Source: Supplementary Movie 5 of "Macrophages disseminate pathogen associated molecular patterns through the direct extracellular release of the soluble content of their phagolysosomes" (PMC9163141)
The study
The authors film living primary mouse macrophages after they have engulfed labelled particles, and ask whether soluble material passes between mature phagolysosomes and the medium outside the cell, and which genes affect this.

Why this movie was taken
It compares bone marrow-derived macrophages conditionally deficient in the autophagy protein Beclin 1 (Cre+, bottom row) with cells from Cre-negative littermates (Cre-, top row). Columns, left to right: brightfield; AF647SE (magenta), a stable reference dye on the 3.0 µm particles; resorufin (yellow). The particles carry the enzyme α-amylase. The medium contains resorufin maltotriose, a substrate that cannot cross membranes and yields fluorescent resorufin when the enzyme cuts it, so yellow signal at a particle reports that outside substrate has met the particle's enzyme. Confocal imaging at 37 °C, between 90 min and 3 h after phagocytosis. The printed clock is hh:mm, from 00:00 (an arbitrary zero) to 01:28. Scale bars 10 µm.

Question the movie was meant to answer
Does the resorufin signal at the particles, in frequency or timing, depend on whether the macrophages have Beclin 1?

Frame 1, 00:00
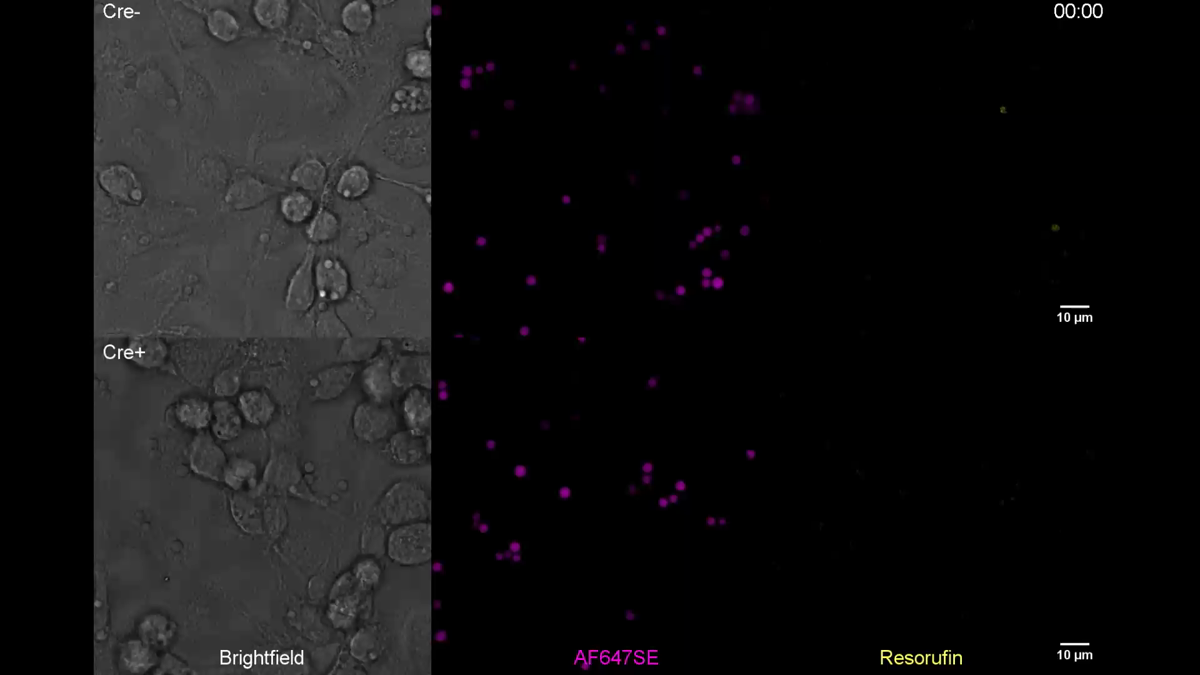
These macrophages are professional phagocytes. They wrap particles in plasma membrane, seal them in phagosomes, then fuse these with endosomes and lysosomes, producing acidic, hydrolase-filled phagolysosomes whose membrane normally holds back large polar solutes. Beclin 1 belongs to the VPS34 lipid kinase complexes that make PI3P, which is known to drive autophagosome formation, LC3-associated phagocytosis and endosomal traffic. The experiment asks whether its loss changes how often, or when, outside solute reaches a mature compartment. Resorufin maltotriose cannot cross membrane, so it must arrive through a breach, a transient opening to the surface, or delivery by endocytic vesicles; the particle's α-amylase then starts its conversion to resorufin. Free resorufin is dimmer in acid and can escape, so signal reflects supply, pH and retention together.

At the start, both genotypes hold rounded and spread cells, and AF647SE marks many particles, singly and in clusters, some over cells and others possibly not engulfed. Nearly all lack resorufin, so most enzyme has apparently met little substrate. In the Beclin 1-competent field, two faint resorufin spots sit where AF647SE is very weak, perhaps particles out of focus or with less dye; the deficient field shows no clear spot. Two spots cannot establish a genotype difference.

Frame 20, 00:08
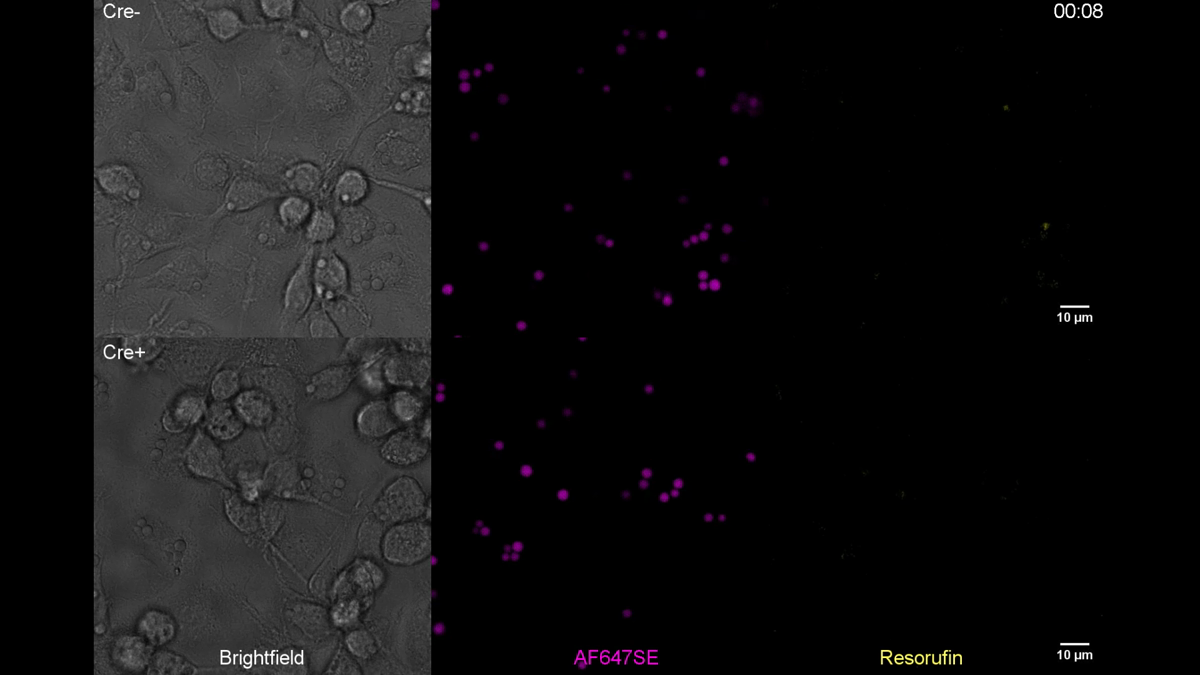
No new particle has clearly begun producing resorufin in either genotype, so substrate entry looks rare over these eight minutes, though weak or acid-quenched product would be missed. In the Beclin 1-competent field, the same two faint signals persist. One shifts about 3 µm together with a weakly AF647SE-labelled particle at the end of a short row, which supports resorufin sitting at that particle. Neighbouring particles in the row stay dark, so if they share its cell, exposure to substrate differs from one compartment to the next. The persistence could mean product is retained, or made about as fast as it leaks away; brightness alone cannot separate these.

A few particles in this field move 3–6 µm while keeping their AF647SE, probably carried by motor-driven transport or by the crawling cell; most move less than 2 µm. Beclin 1-deficient cells also change shape and shift their particles slightly, so they remain active, but show no clear resorufin spot. That is still too little to attribute to genotype.

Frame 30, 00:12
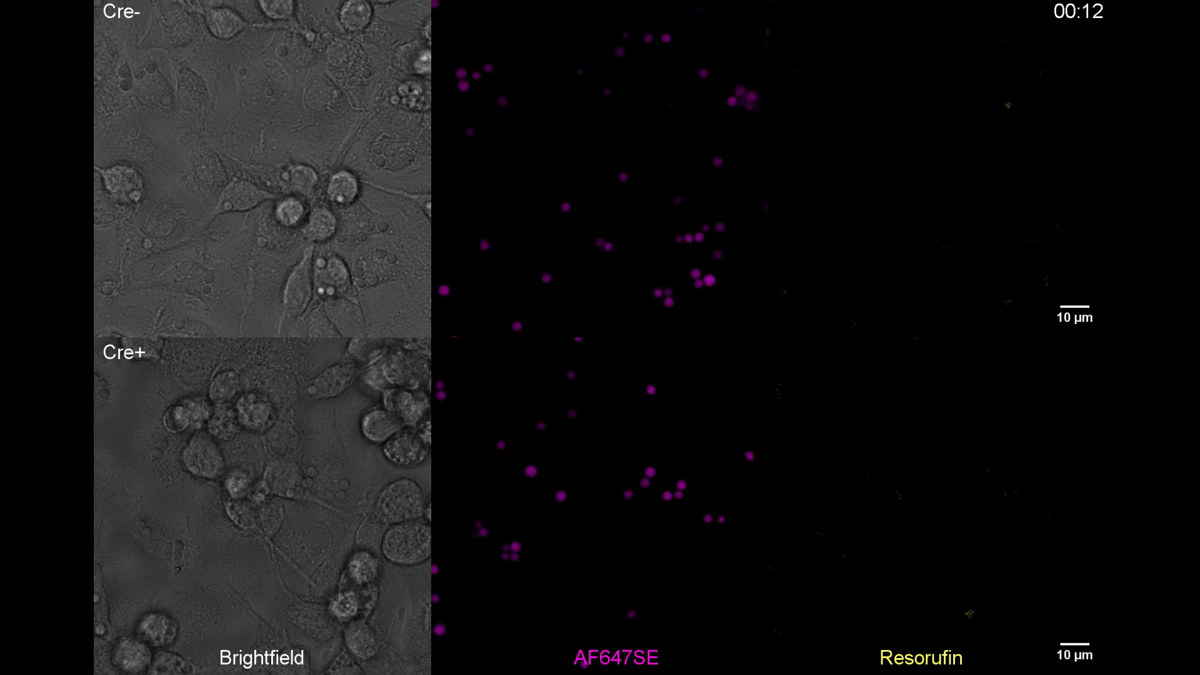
One Beclin 1-deficient macrophage now seems to have let outside substrate reach its particle. Resorufin appears within this four-minute step at a single AF647SE-labelled particle that was dark before, lying at or near a spread cell beside a tight cell group. AF647SE stays similar, so focus is an unlikely cause. If the particle is enclosed, Beclin 1 is not strictly required for this contact, assuming deletion succeeded in that cell. The abrupt rise could reflect a brief opening, a vesicle delivering substrate, or a pH rise unmasking product already present.

In the Beclin 1-competent field, the particle in the short row loses its resorufin while its weak AF647SE remains. So product was not held there stably: resorufin probably leaked out faster than it was made, or the compartment re-acidified and dimmed it. The other faint signal persists. One gain and one loss point to intermittent signals, but cannot show a genotype difference in frequency or timing.

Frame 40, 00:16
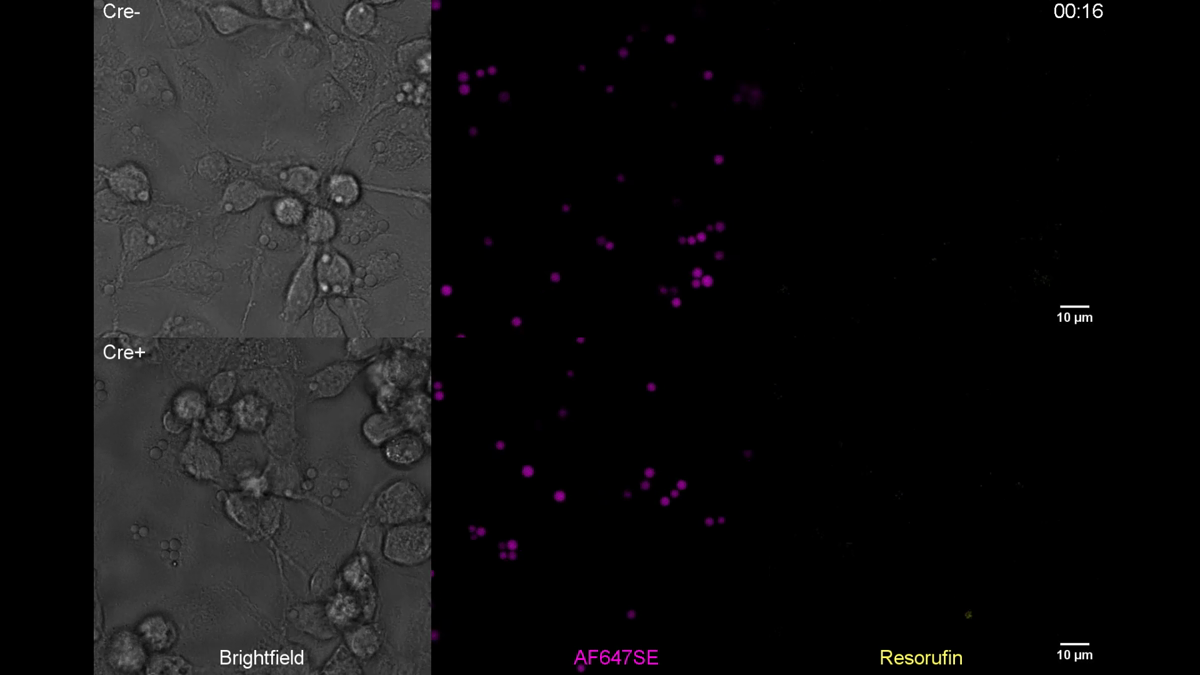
The Beclin 1-deficient macrophage's particle still carries resorufin at unchanged brightness four minutes after it appeared, with AF647SE much the same. Resorufin can escape and dims in acid, so the particle either still makes product or its compartment retains some; substrate trapped after one brief entry could feed the enzyme without continued access. The steady level shows that gain and loss are roughly balanced, or that both are slow.

In the Beclin 1-competent field, the last clear resorufin spot has gone. It sat at a faintly dyed particle over the spread cell above the tight group. The focal plane has probably shifted, since other AF647SE particles, including a cluster in one cell, dim sharply, but this particle keeps its faint AF647SE at about the same level and its outline can be made out in brightfield. Product leakage or re-acidification therefore explains the loss better than defocus.

No new particle lights up in either genotype, so detectable contact with outside substrate remains rare. One surviving spot in the deficient field says little about genotype.

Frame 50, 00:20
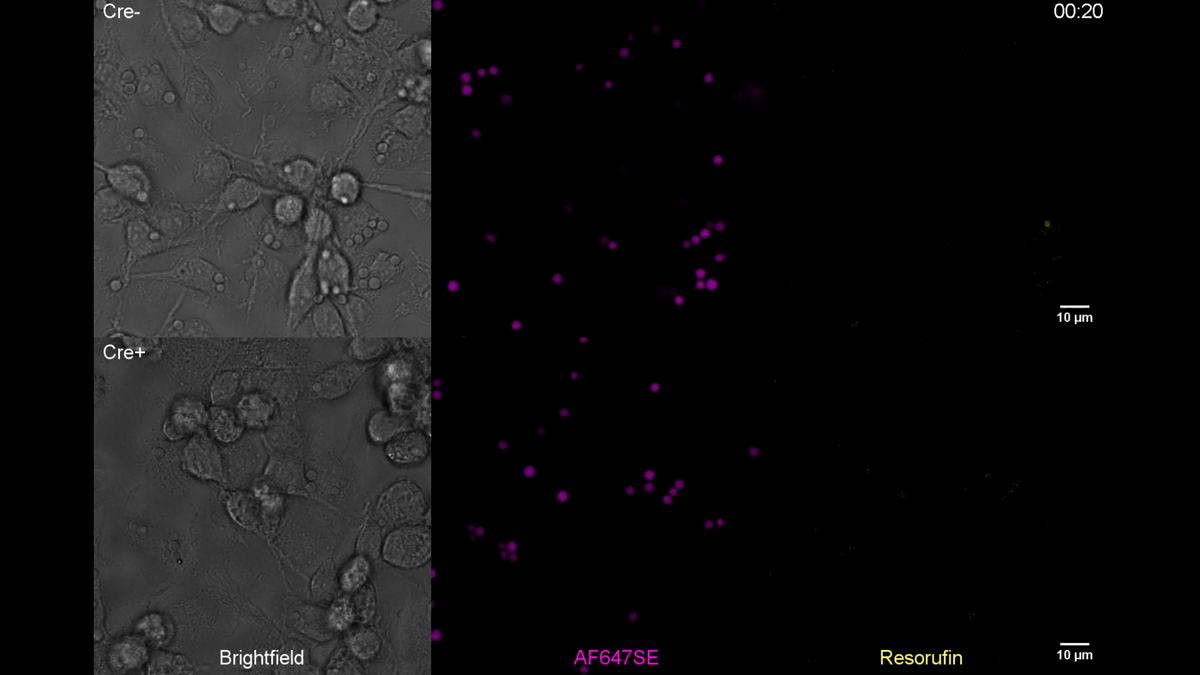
In the Beclin 1-competent field, a particle's enzyme has probably met outside substrate again. Resorufin returns at a weakly AF647SE-labelled particle in the short row over a spread macrophage, apparently the one that went dark at 00:12. If so, that loss did not mean the enzyme was spent, and its compartment may gain and lose signal repeatedly, through renewed substrate entry or a swing in pH that unmasks product. Refocusing could contribute, since the particle is weakly labelled and the focal plane is shifting. Its brighter-labelled neighbours stay dark, so the change remains local to one particle.

In the Beclin 1-deficient field, the resorufin-positive particle fades to near background while its AF647SE remains clear, so gross defocus is unlikely. Rising by 00:12, steady to 00:16 and almost gone now, the signal fits a brief supply of substrate followed by product leakage or re-acidification. Both genotypes have now shown a transient signal, but one example each cannot compare frequency or duration.

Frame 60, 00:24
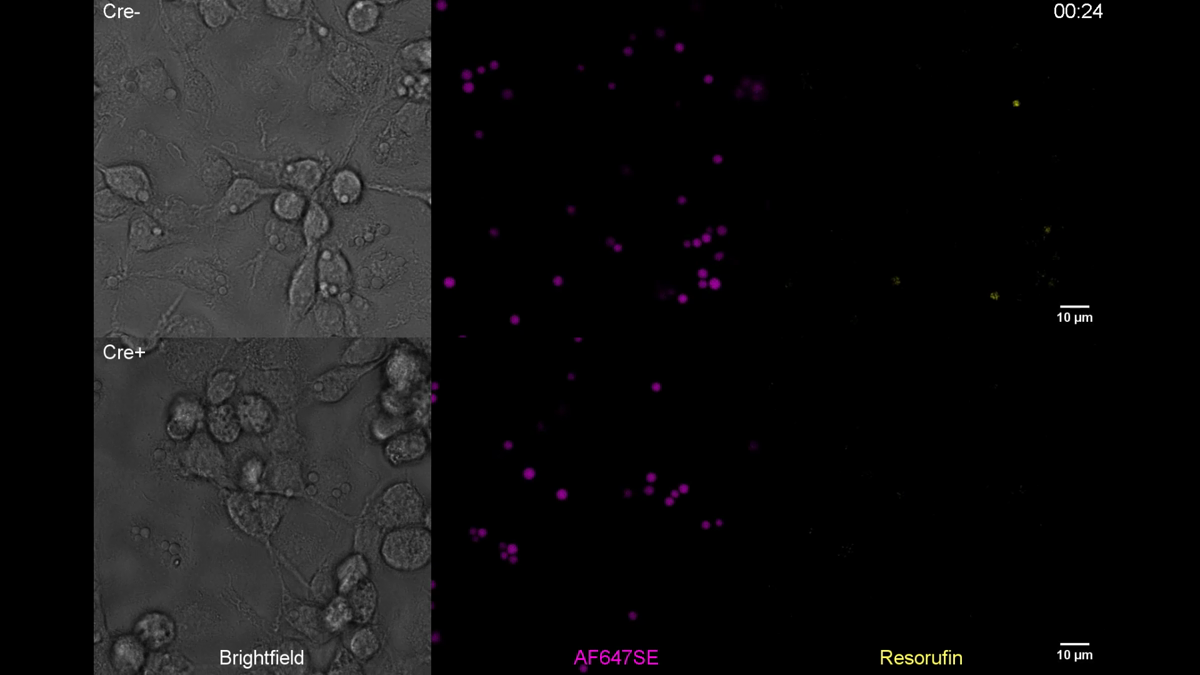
Substrate has probably reached several compartments in the Beclin 1-competent macrophages. Three resorufin spots appear where none was clear at 00:20, and the short-row particle keeps its signal. The brightest sits at the faintly dyed particle over the spread cell above the tight group, which carried resorufin from 00:00 to 00:12 and has now lit again. Its faint AF647SE is the same as at 00:20, so renewed substrate or a pH rise explains the return better than refocusing. A second, much weaker signal rises at a clearly labelled particle over a spread cell to one side of the group, again with AF647SE nearly unchanged. The third, by the elongated cells of the group, lies against blurred AF647SE particles, so there a focal shift could have revealed existing product.

These spots are well separated, apparently in different cells, and most brightly labelled particles stay dark. That fits independent, compartment-level events rather than a general rise in leakiness, and two particles have now signalled more than once.

The Beclin 1-deficient field shows no clear spot, though several particles there lose AF647SE as focus shifts. The imbalance now favours the competent cells, but one time point with so few events cannot separate a genotype effect from chance.

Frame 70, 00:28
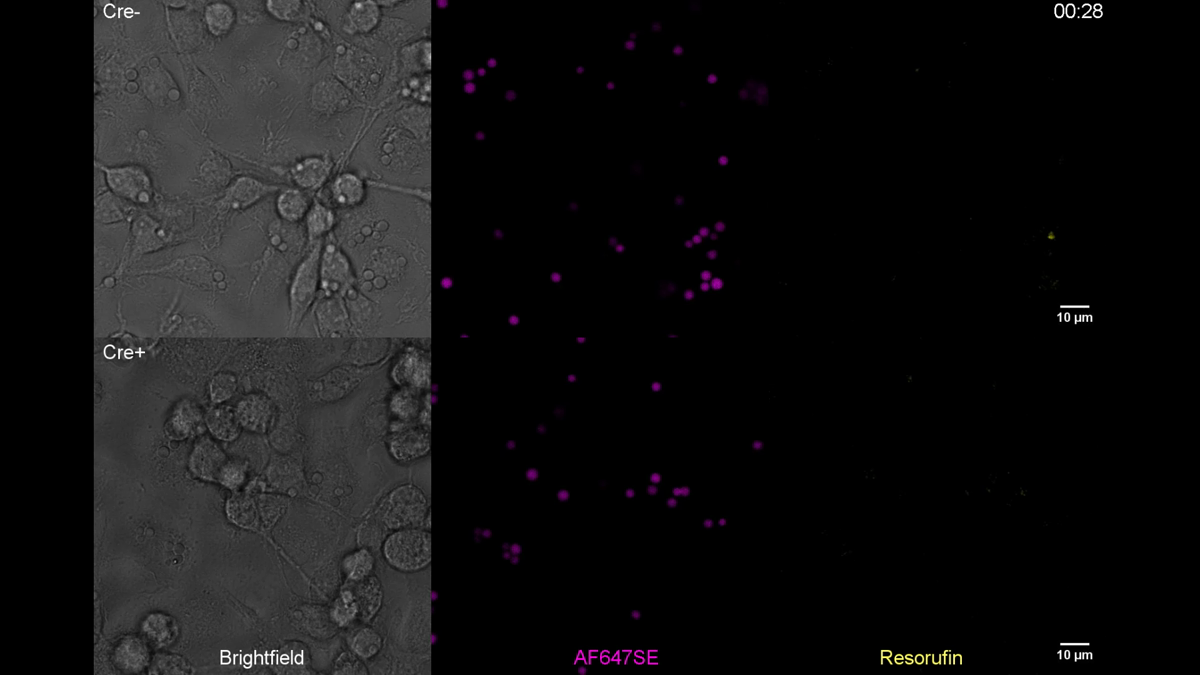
Most compartments that had lit up in the Beclin 1-competent macrophages have lost their resorufin within one four-minute step, so detectable signal can be brief. The clearly labelled particle over the spread cell beside the tight group falls to near background while keeping its AF647SE, which makes defocus unlikely; product probably leaked out, or the compartment re-acidified and dimmed it. The faintly dyed particle over the cell above the group goes dark too, although its AF647SE persists and its outline is visible in brightfield, so the same explanation holds. Only at the site by the elongated cells, where AF647SE is blurred, does a focal shift remain a fair alternative.

The short-row particle behaves differently. Its resorufin has lasted since 00:20 and now looks brighter, while its AF647SE stays weak. Its enzyme may still be receiving substrate, or its compartment may have become less acidic; refocusing could also add to the rise.

Beclin 1-deficient macrophages shift and reshape, so they are still active, but none shows resorufin clearly above background. With only one firm spot left in the competent field, the imbalance seen at 00:24 has largely disappeared.

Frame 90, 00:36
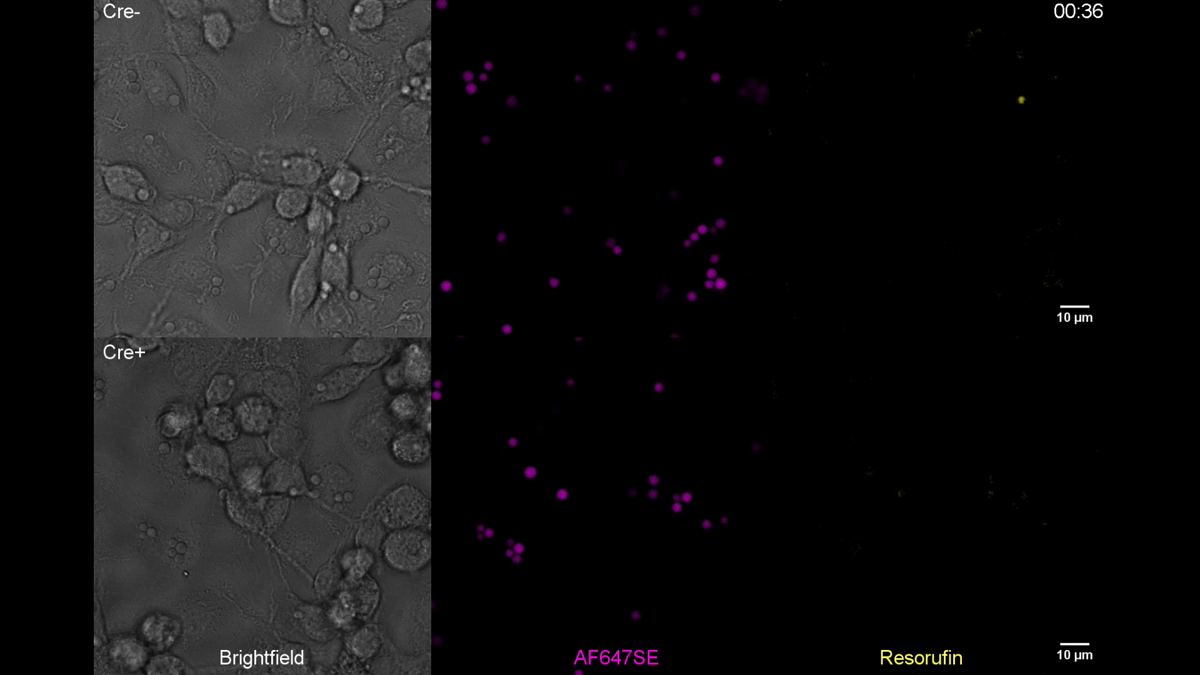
Substrate-derived signal in the Beclin 1-competent macrophages is again changing site by site. The short-row particle loses its resorufin by 00:32 and stays dark, while its weak AF647SE remains. Its second bright phase therefore lasted roughly eight to twelve minutes, outlasting the brief spots of 00:24, and probably ended when leakage or re-acidification outpaced new product.

By 00:32 the faintly dyed particle over the spread cell above the tight group lights for a third time, after 00:00–00:12 and 00:24. The signal persists to 00:36, brighter than before, and shifts about 2 µm with the particle, so it is not a single-frame flicker. AF647SE there is now only a trace, weaker than at 00:24, while the particle can still be made out in brightfield. Resorufin rising as AF647SE falls argues against refocusing and favours renewed substrate entry or a pH rise. The particle may have carried little dye from the start, or be losing dyed protein to proteolysis, while its enzyme stays active.

In the Beclin 1-deficient field, one clearly labelled particle shows a resorufin hint too close to background to count. Cells there keep reshaping, and one time point of this kind still says little about genotype.

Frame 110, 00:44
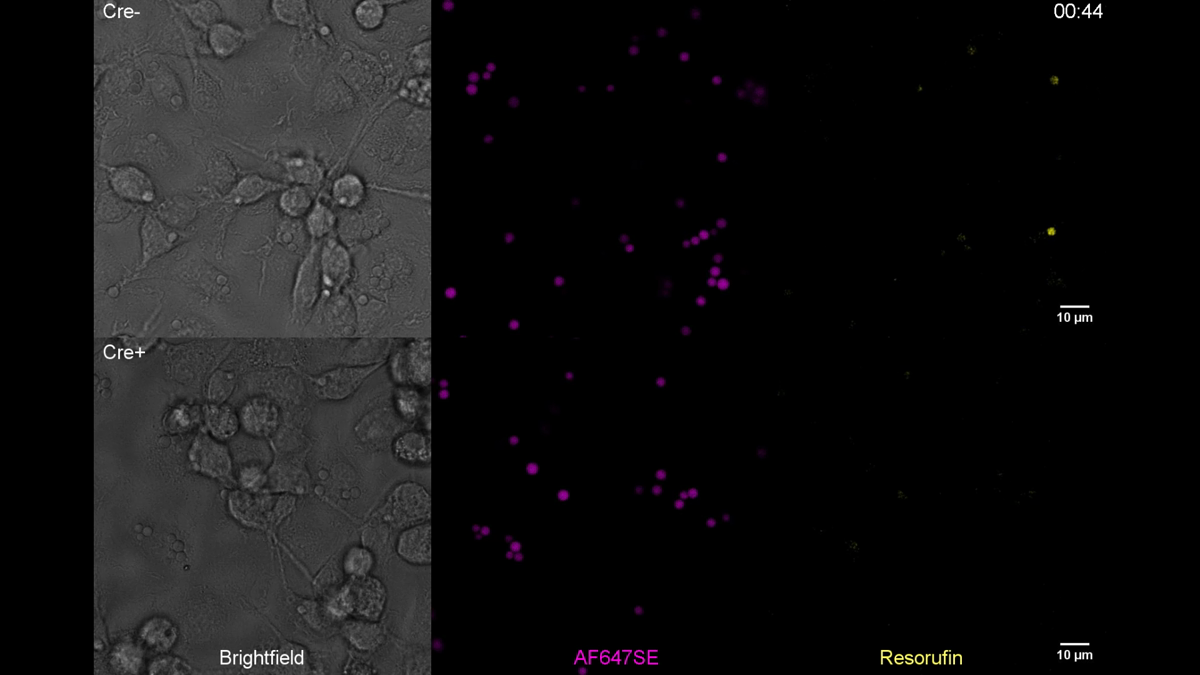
Outside substrate probably reached several separate compartments in the Beclin 1-competent macrophages over these eight minutes. The firmest case is a lone particle above the tight group: resorufin appears by 00:40 and persists at 00:44 while AF647SE changes little, favouring new product or a pH rise over refocusing. The weakly labelled short-row particle, dark at 00:40, is very bright again by 00:44. This third bright phase shows its enzyme remains active and suggests repeated contact or swings in pH, while its neighbours stay dark.

Other signals are shorter. The site by the elongated cells that lit at 00:24 is brightest of all at 00:40, then dark by 00:44, though its blurred AF647SE also dims and focus may contribute. A pair of particles beside those cells lights at 00:40, one more than the other, then fades. The faintly dyed particle over the cell above the group has lost its resorufin by 00:40, ending its third phase after four to twelve minutes. Two further labelled particles show faint resorufin at 00:44.

Beclin 1-deficient macrophages show only faint hints at a few labelled particles, near background. The imbalance again favours competent cells. Their tally includes repeat events at three sites, but also new events at particles that had been dark.

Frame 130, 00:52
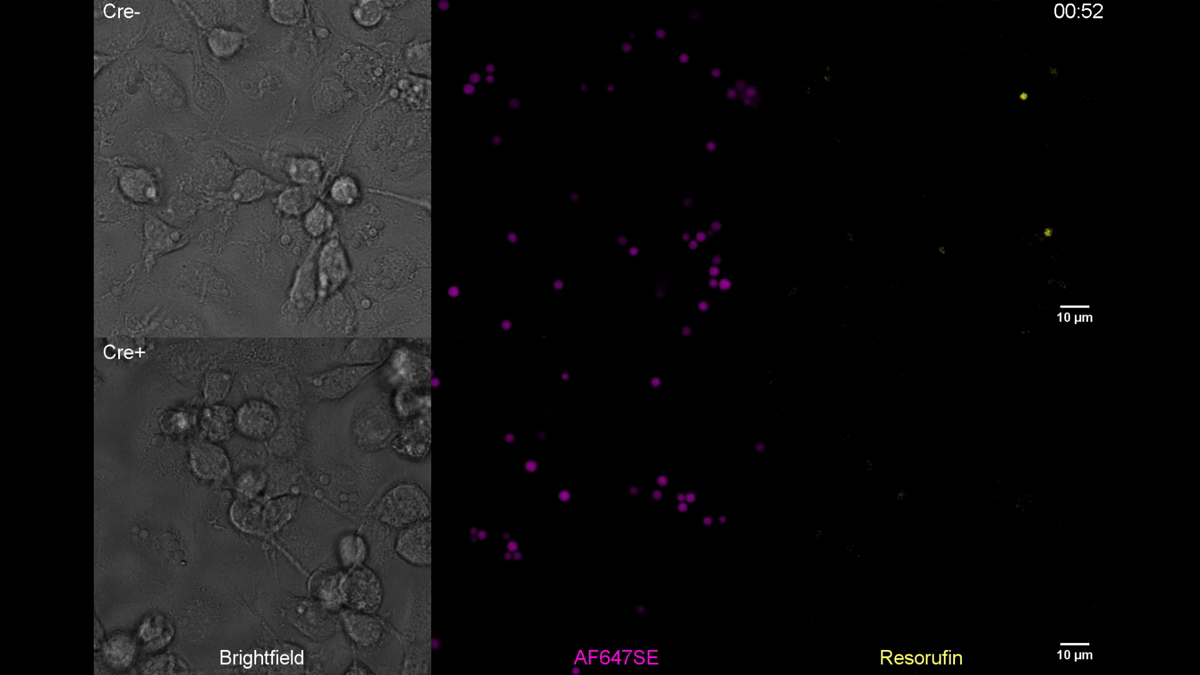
Beclin 1-competent macrophages still show brief substrate-derived signals. The lone particle above the tight group dims to less than half by 00:48 and further by 00:52, with AF647SE still clear, so its product was lost or dimmed by acid over roughly eight minutes rather than at once. The short-row particle dims at 00:48, then largely recovers by 00:52. Fresh substrate, a pH swing or slight refocusing could explain this, but its enzyme does not appear exhausted.

The strongest new signal is the fourth bright phase of the faintly dyed particle over the spread cell above the group, arising only at 00:52. Its AF647SE has by now all but vanished, yet a small round particle lies at the same place in brightfield. Its dye signal has been lost while other particles keep theirs, so a compartment can still yield strong resorufin after its reference dye is undetectable. A dimmer spot lacking the dye, left of the elongated cells, persists from 00:48 and likewise coincides with a small round particle in brightfield, so it too is probably an undyed or stripped particle.

Beclin 1-deficient macrophages keep reshaping, but only hints persist at strongly dyed particles. Similar hints at bright competent-field particles suggest background or dye crosstalk. The imbalance persists, and the signals without dye can now be tied to particles.

